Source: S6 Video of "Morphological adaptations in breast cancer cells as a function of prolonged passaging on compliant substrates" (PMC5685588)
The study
The authors culture two human breast cancer cell lines, MDA-MB-231 and MCF-7, on collagen-coated polyacrylamide gels of different stiffness or on tissue culture polystyrene (TCP), and measure attachment, proliferation, shape, area and spreading rate.

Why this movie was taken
It is the rigid-substrate control for the MCF-7 live imaging. Cells grown on TCP were harvested with trypsin and seeded again (condition TCP→TCP). The caption says TCP; the methods say that for live imaging this control surface was a collagen-coated glass coverslip. Single panel, transmitted light, greyscale, no fluorescent marker (methods say brightfield; the frames look like phase contrast). 20X objective. Imaging began just after seeding; the methods give one image every 15 s for 5 h, but this file has only about 55 frames, so its frame interval and the exact time span are not known. No clock or scale bar is visible in the first and last frames.

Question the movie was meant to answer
What happens to the attachment, shape and area of MCF-7 cells on a rigid surface in the hours after seeding, and when?

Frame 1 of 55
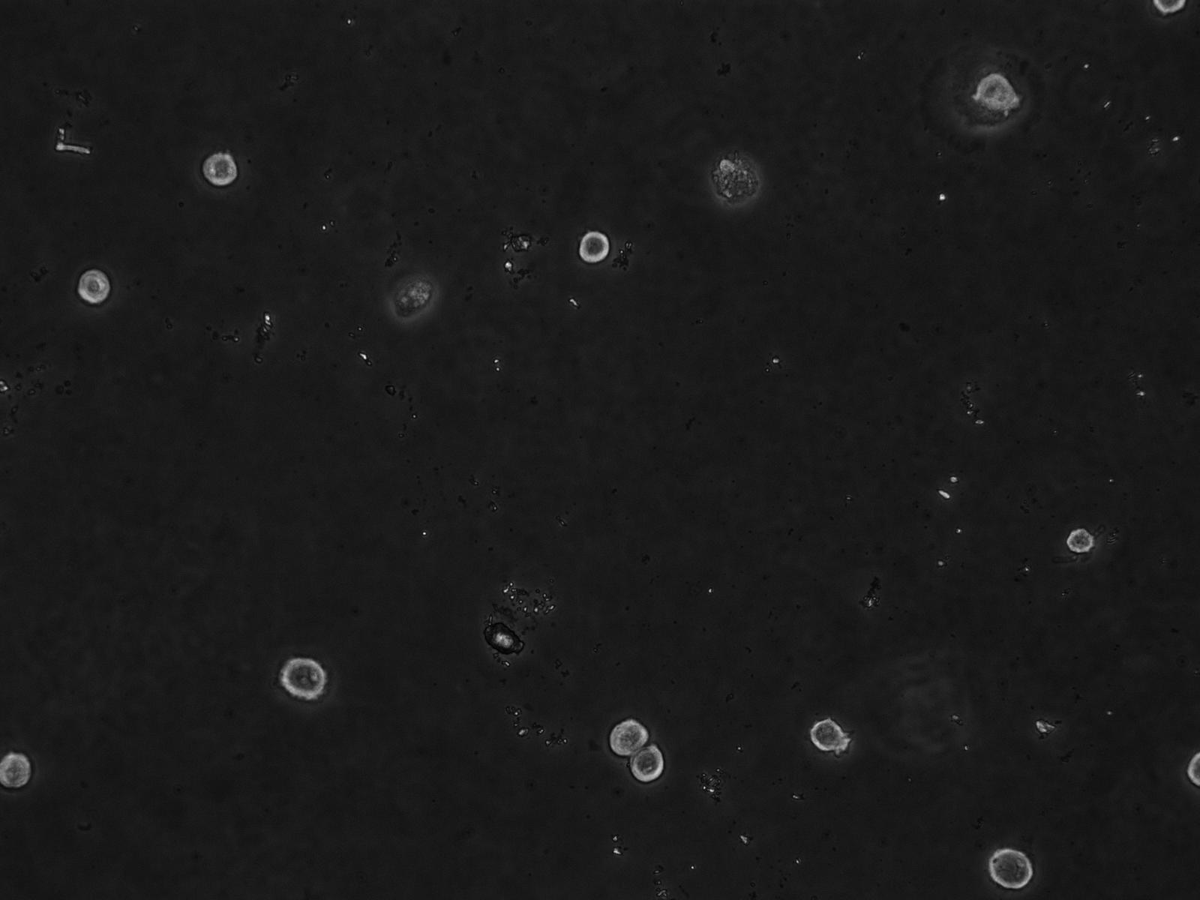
These are MCF-7 cells, an epithelial-like breast cancer line that normally grows as flattened, cohesive islands joined by E-cadherin. Trypsin has cut their hold on the old surface and on their neighbours, so cortical actomyosin tension has pulled most of them into near-spheres, thick enough to show bright phase rims. From other work, reattachment begins when integrins (α2β1 and α1β1 on collagen) bind ligand. Talin and vinculin then link them to actin, and actin polymerization pushes the edge outward. A rigid surface resists the cell's pull, which lets adhesions strengthen, so this control shows how far and how fast the cells spread without a soft gel limiting them.

At this moment the population is mostly rounded and sparse, and most cells must spread alone. One pair is touching, either an incompletely separated doublet, recent daughters or a chance contact. A few cells have small blebs or protrusions, perhaps early probing of the surface. One cell near the upper right is already ahead: its compact body sits inside a faint sheet about three body-widths across, with a ragged dark margin. Attached debris is crisp, so this is probably a real lamella, or a flat cell lying beneath a round one, rather than an out-of-focus halo. Two granular cells may be damaged, and a ghostly outline at lower right is probably something out of the focal plane, such as a cell still suspended. Rounded shape alone cannot tell whether a cell has already attached.

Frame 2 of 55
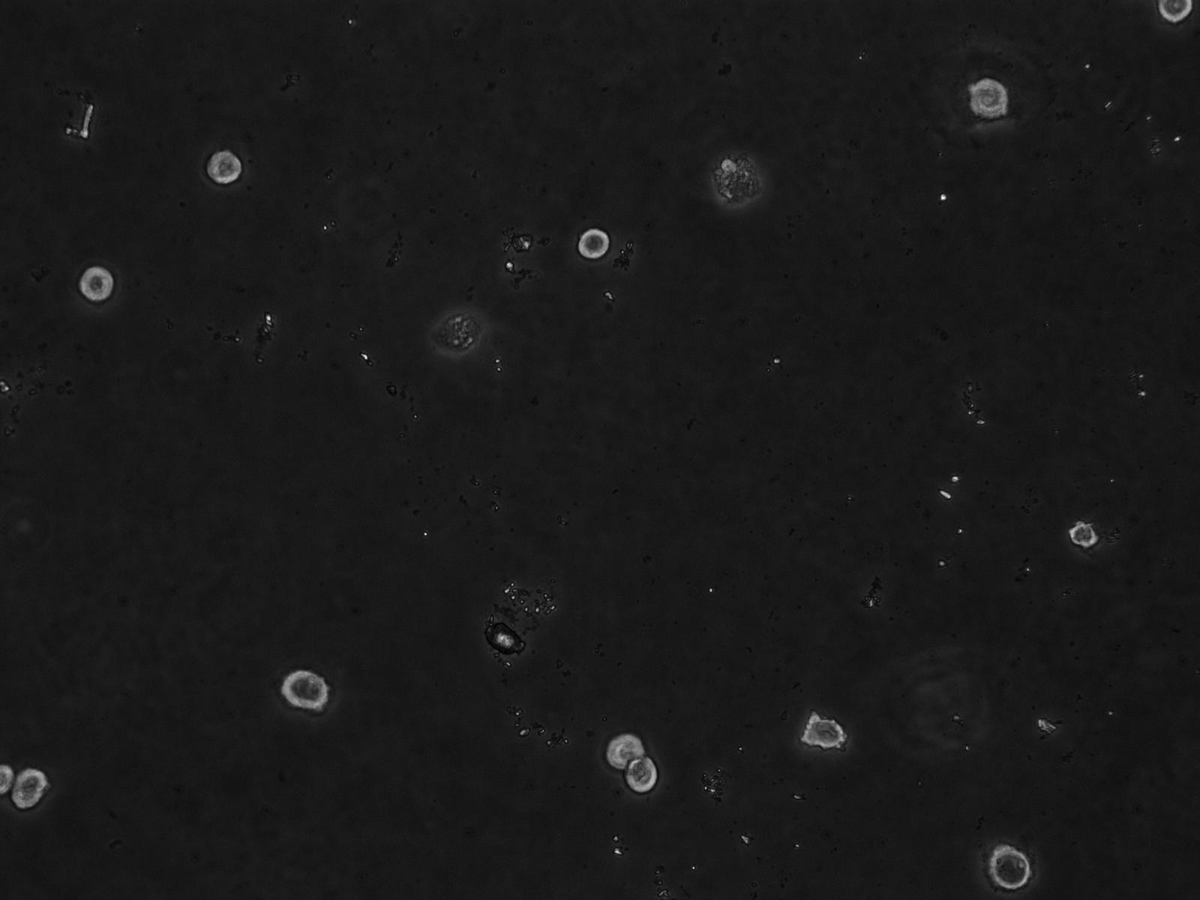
Most cells are still rounded, but several are already losing their smooth outline, which suggests that the actin cortex is being remodelled locally before most form any broad lamella. The cell right of the touching pair has become angular with pointed corners, and the lowest right-hand cell shows the first faint dark fringe outside its bright rim. Early integrin contacts probably hold a few points while actin pushes or the cortex contracts between them; blebbing in a loosely held cell could look similar.

Attachment is weak or incomplete for many cells. The touching pair shifts as a unit, and the left-edge cell moves in with a second cell beside it, while most material stuck to the surface barely moves. One granular cell travels about a cell diameter, so it is probably drifting unattached; the other stays put. At upper right the faint sheet is still there, more than three body-widths across, and its ragged margin has changed shape around the compact body. A moving margin of this kind fits a live lamella being remodelled by actin, or a flat cell beneath a rounded one.

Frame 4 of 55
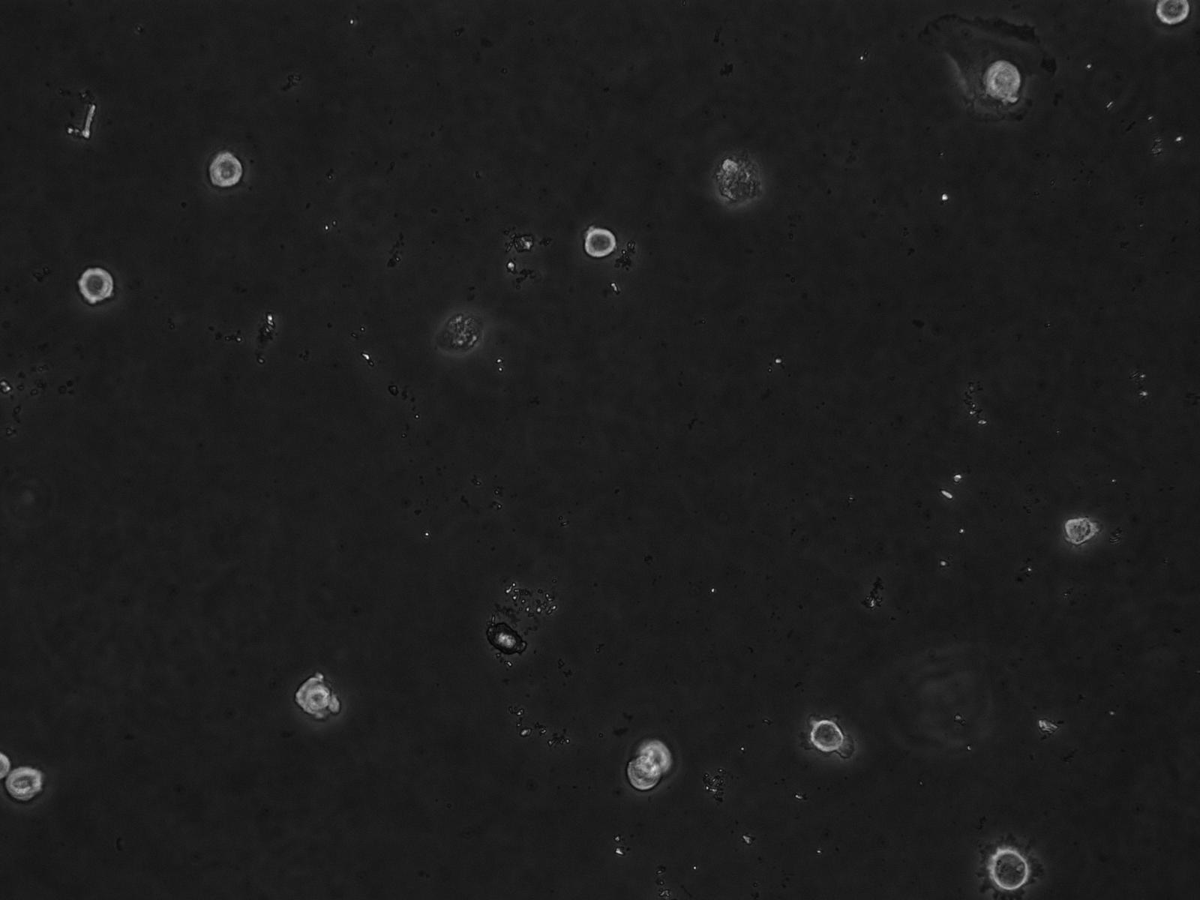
The first cells are moving from probing to spreading, and they are not in step. At upper right the thin sheet, about four body-widths across, becomes lopsided: its dark, ragged margin sweeps outward on the upper side while the lower edge draws in close beneath the rounded body. A lamella that gains on one side and loses on the other is still choosing where to hold, although a flat cell beneath a rounded one is not excluded. Arp2/3-driven actin growth probably pushes the advancing margin while new integrin adhesions hold it.

The lowest right-hand cell strengthens its dark fringe into a border all around its still-bright body, suggesting early, roughly symmetrical spreading. The angular cell beside the pair rounds its body and shows a similar, patchier fringe. So the edge can flatten before the thick body does.

Others lag: the lower-left cell shifts and bears small lobes, probably blebs. The touching pair swivels until the two overlap, showing that they hold each other better than the substrate. Both granular cells barely move, so the earlier drifter may have settled.

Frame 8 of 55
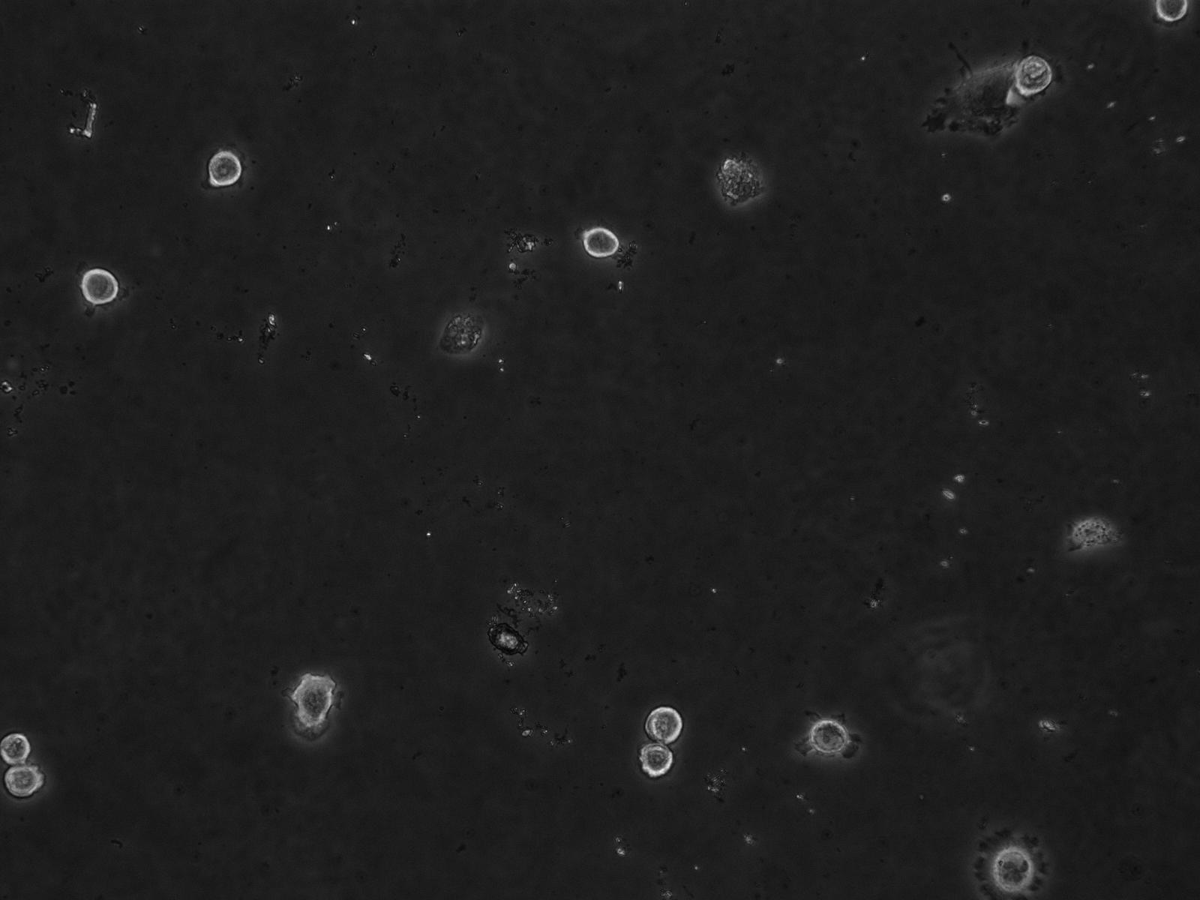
Spreading is widening from a few pioneers, still out of step. The lowest right-hand cell extends its fringe into a patchy ring while its body stays rounded, suggesting actin-driven protrusion at many sites. Its neighbour beside the pair instead concentrates thin, dark fans on opposite sides, an early axis. The far-right cell widens into a low, granular half-moon and loses its bright rim, so its body is flattening. That resemblance makes the two stationary granular cells more likely flattened and attached than floating or damaged, as I first suggested.

The lower-left cell keeps remodelling its lobes, then lengthens with a faint skirt, perhaps moving from blebbing to adhesion. Both doublets still pivot but remain joined, with little spreading.

At upper right, the sheet loses its upper margin, leaving thin strands that may be retraction fibres, and extends down-left as the round body shifts the other way. One cell may be repolarizing, but a round cell sliding off a flat one now seems at least as likely.

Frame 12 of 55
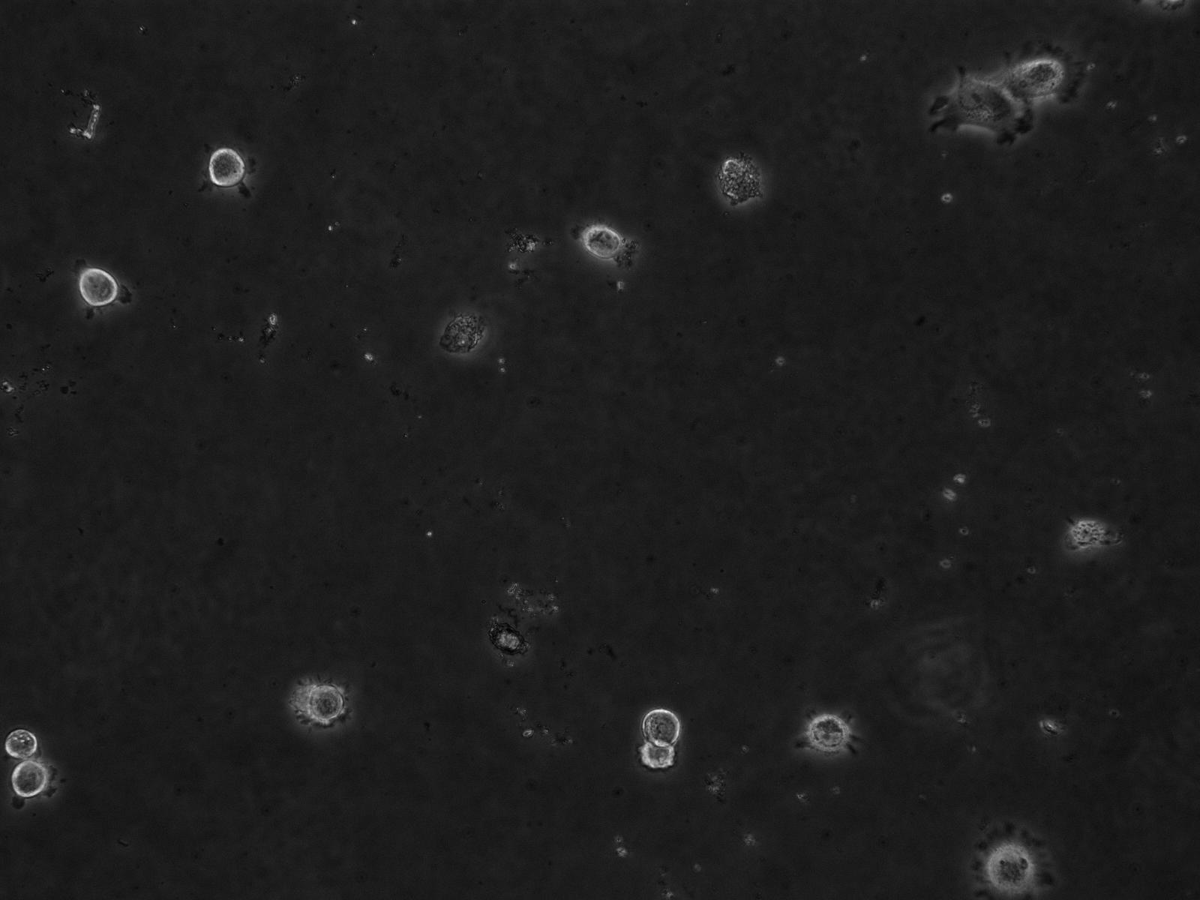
Spreading is now recruiting the laggards. The lower-left cell stops throwing out lobes, passes through an off-centre skirt, then develops a short, spiky fringe around most of its edge while a round central body, possibly the nuclear region, becomes distinct. This fits a switch from cortical blebbing to adhesion-supported actin protrusion. Of the two rounded upper-left cells, the lower one enlarges small tufts it already had and the upper one now puts out its own. The lower cell of the left-edge doublet and the upper-middle cell also extend tufts, the latter on both sides as its rim dims. Bodies still lag behind edges.

At upper right, the round body flattens into an oval with its own fringe, beside a sheet with a separate central body. Two touching cells now fit better than the single repolarizing cell I had considered; whether they share a junction cannot be seen.

The middle doublet overlaps more and its lower cell turns lobed, without clear spreading. The far-right cell narrows and becomes coarser, so its earlier flattening was not sustained. The granular pair stays put without spreading, leaving damage possible.

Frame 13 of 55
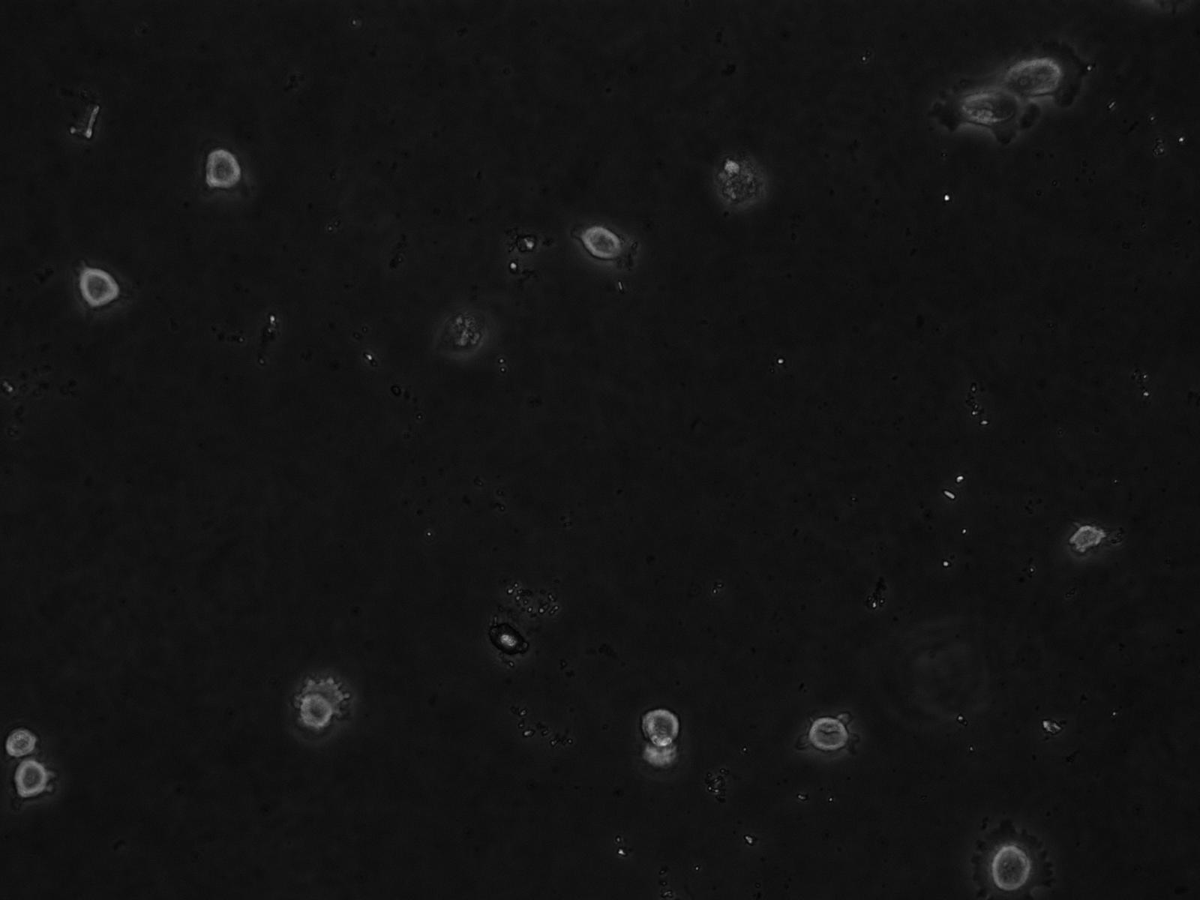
The spreading cells mostly hold their positions and keep the footholds they had built. The focus has dropped towards the substrate, sharpening the small attached debris, so dimmer rims and smoother bodies here do not show that cells flattened. What this plane adds is a view of the cell base. The cell beside the middle doublet has its dark fans resolved as thin lobes at several corners, and the lowest right-hand cell keeps its broken ring. Discrete protrusions of this kind probably reflect local actin growth, stabilised where integrin adhesions hold.

The lower-left cell's spiky fringe now lies mainly on its upper side, with the round body opposite, suggesting early asymmetry. The two upper-left cells look more angular, consistent with tension between a few anchored points. At upper right, two oval bodies lie side by side, strengthening the two-cell reading.

The middle doublet's lower cell is blurred in this plane, so it probably sits higher and is poorly attached. The ghostly outline stays in place, making my suspended-cell reading less likely.

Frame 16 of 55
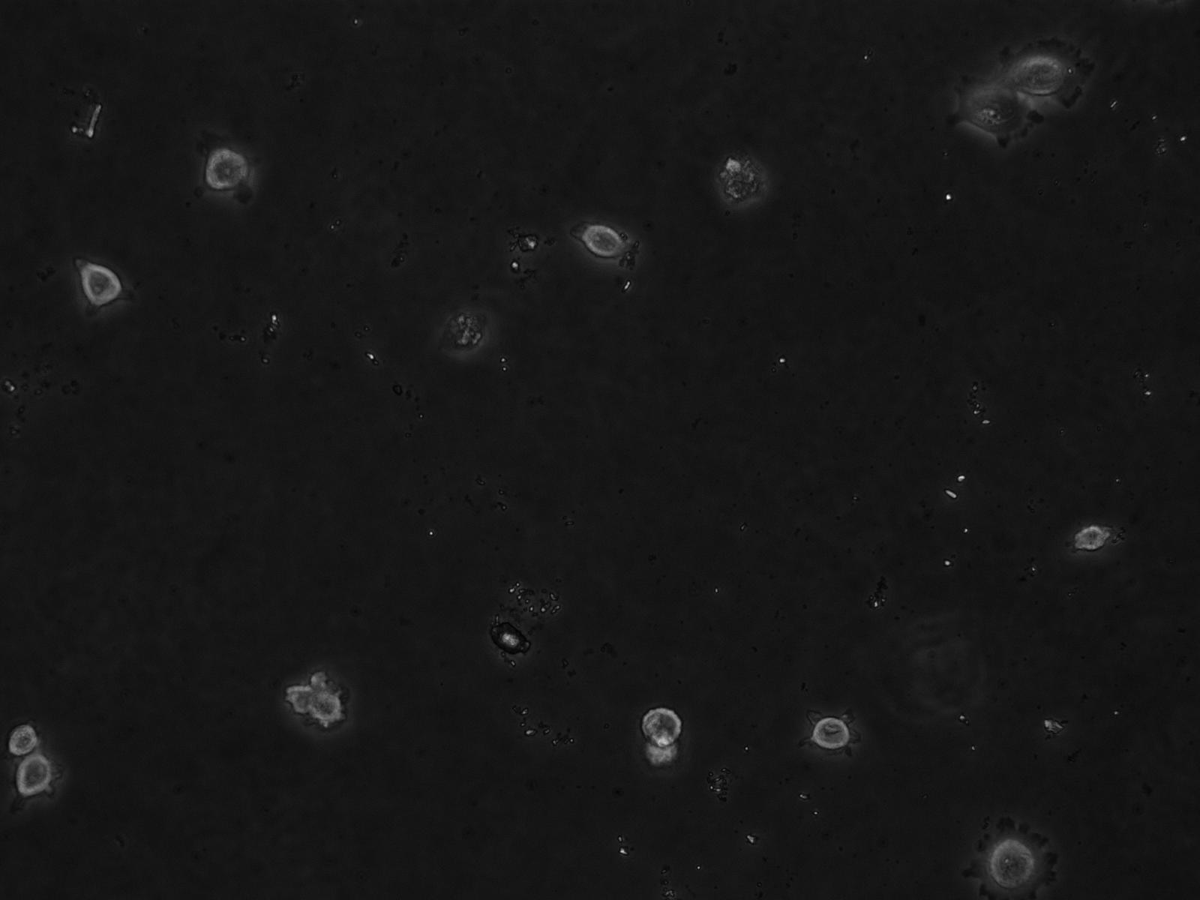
The best-anchored cells are now flattening their bodies over footholds made earlier. The lowest right-hand cell keeps its ring of dark lobes while its body broadens and loses its bright rim. In the upper-right pair, the lower body widens and dims into its sheet. Attached debris looks about equally sharp, so focus is a less likely cause here. Probably adhesions are holding the margin while the cortex relaxes and thins.

One upper-left cell gains dark lobes on several sides of a broader body. Its neighbour draws out a pointed corner, suggesting pull against a few anchors.

The lower-left cell goes backwards: it quickly loses its spiky fringe, pushes out a thick leftward lobe, then adds another above. My reading of a switch to adhesion-supported protrusion was premature; those contacts were probably too weak to last, and renewed blebbing is likely.

Both doublets stay joined, with only small tufts on the left-edge pair's lower cell.

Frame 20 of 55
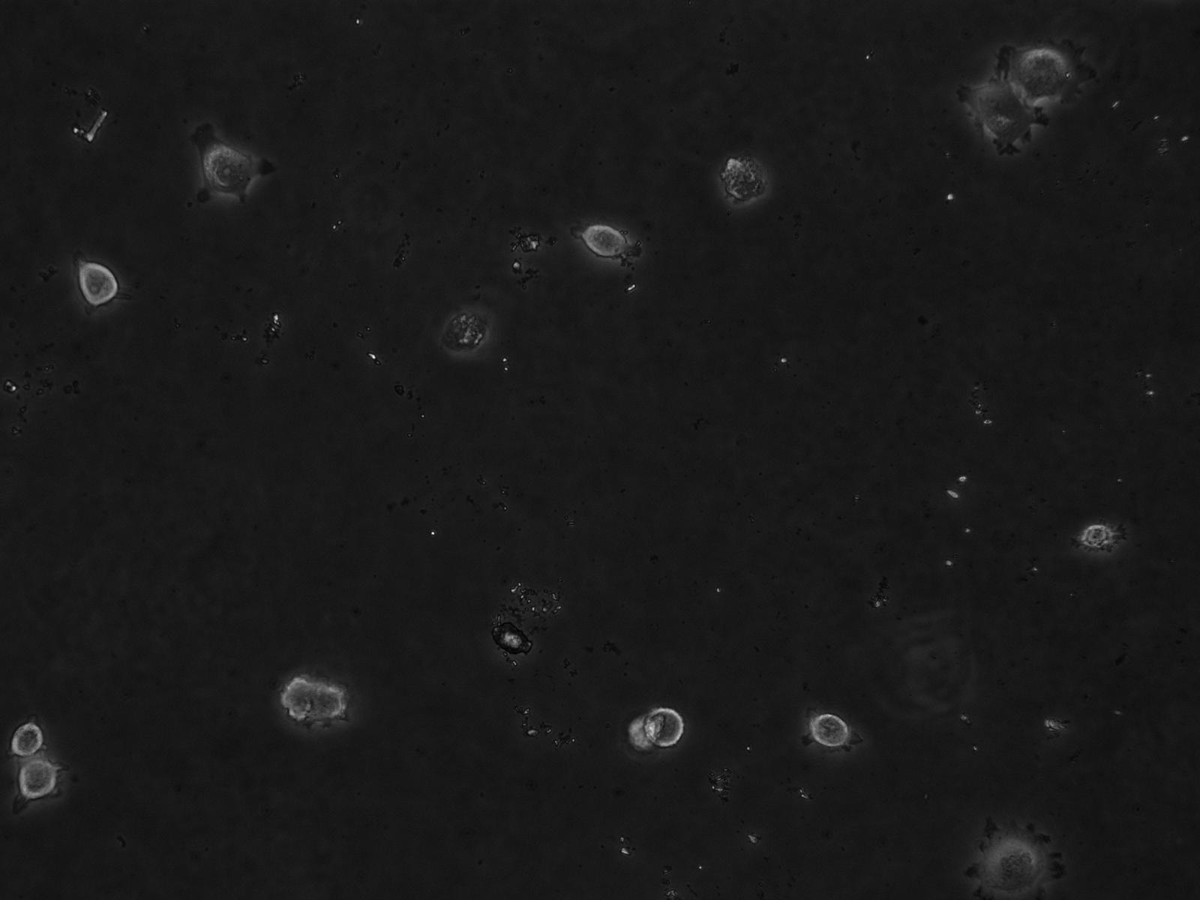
Spreading now separates cells whose anchors hold from cells whose anchors give way. The upper-left cell with dark lobes is the clearest success: its body broadens and loses its bright rim while lobes at several corners lengthen, leaving a flat, star-like outline. Probably integrin adhesions hold these corners while actin extends them and the cortex between them stays under tension. The lowest right-hand cell keeps its ring as its body dims further.

Flattening is not one-way. In the upper-right pair, the lower cell briefly becomes compact and bright-rimmed, then widens and dims again, suggesting contraction and re-spreading, though focus may contribute. The pointed upper-left neighbour blunts its corner. In the cell beside the middle doublet, the upper-right fan thins to a strand and disappears and the upper-left one shrinks, while the lower ones stay.

The lower-left cell quickly merges its large lobes into a knobbly oblong, broader than before, with short dark spikes along its lower edge. Its cortex remains active, but some contact with the surface probably persists beneath. The middle doublet swings sideways, still joined and weakly anchored.

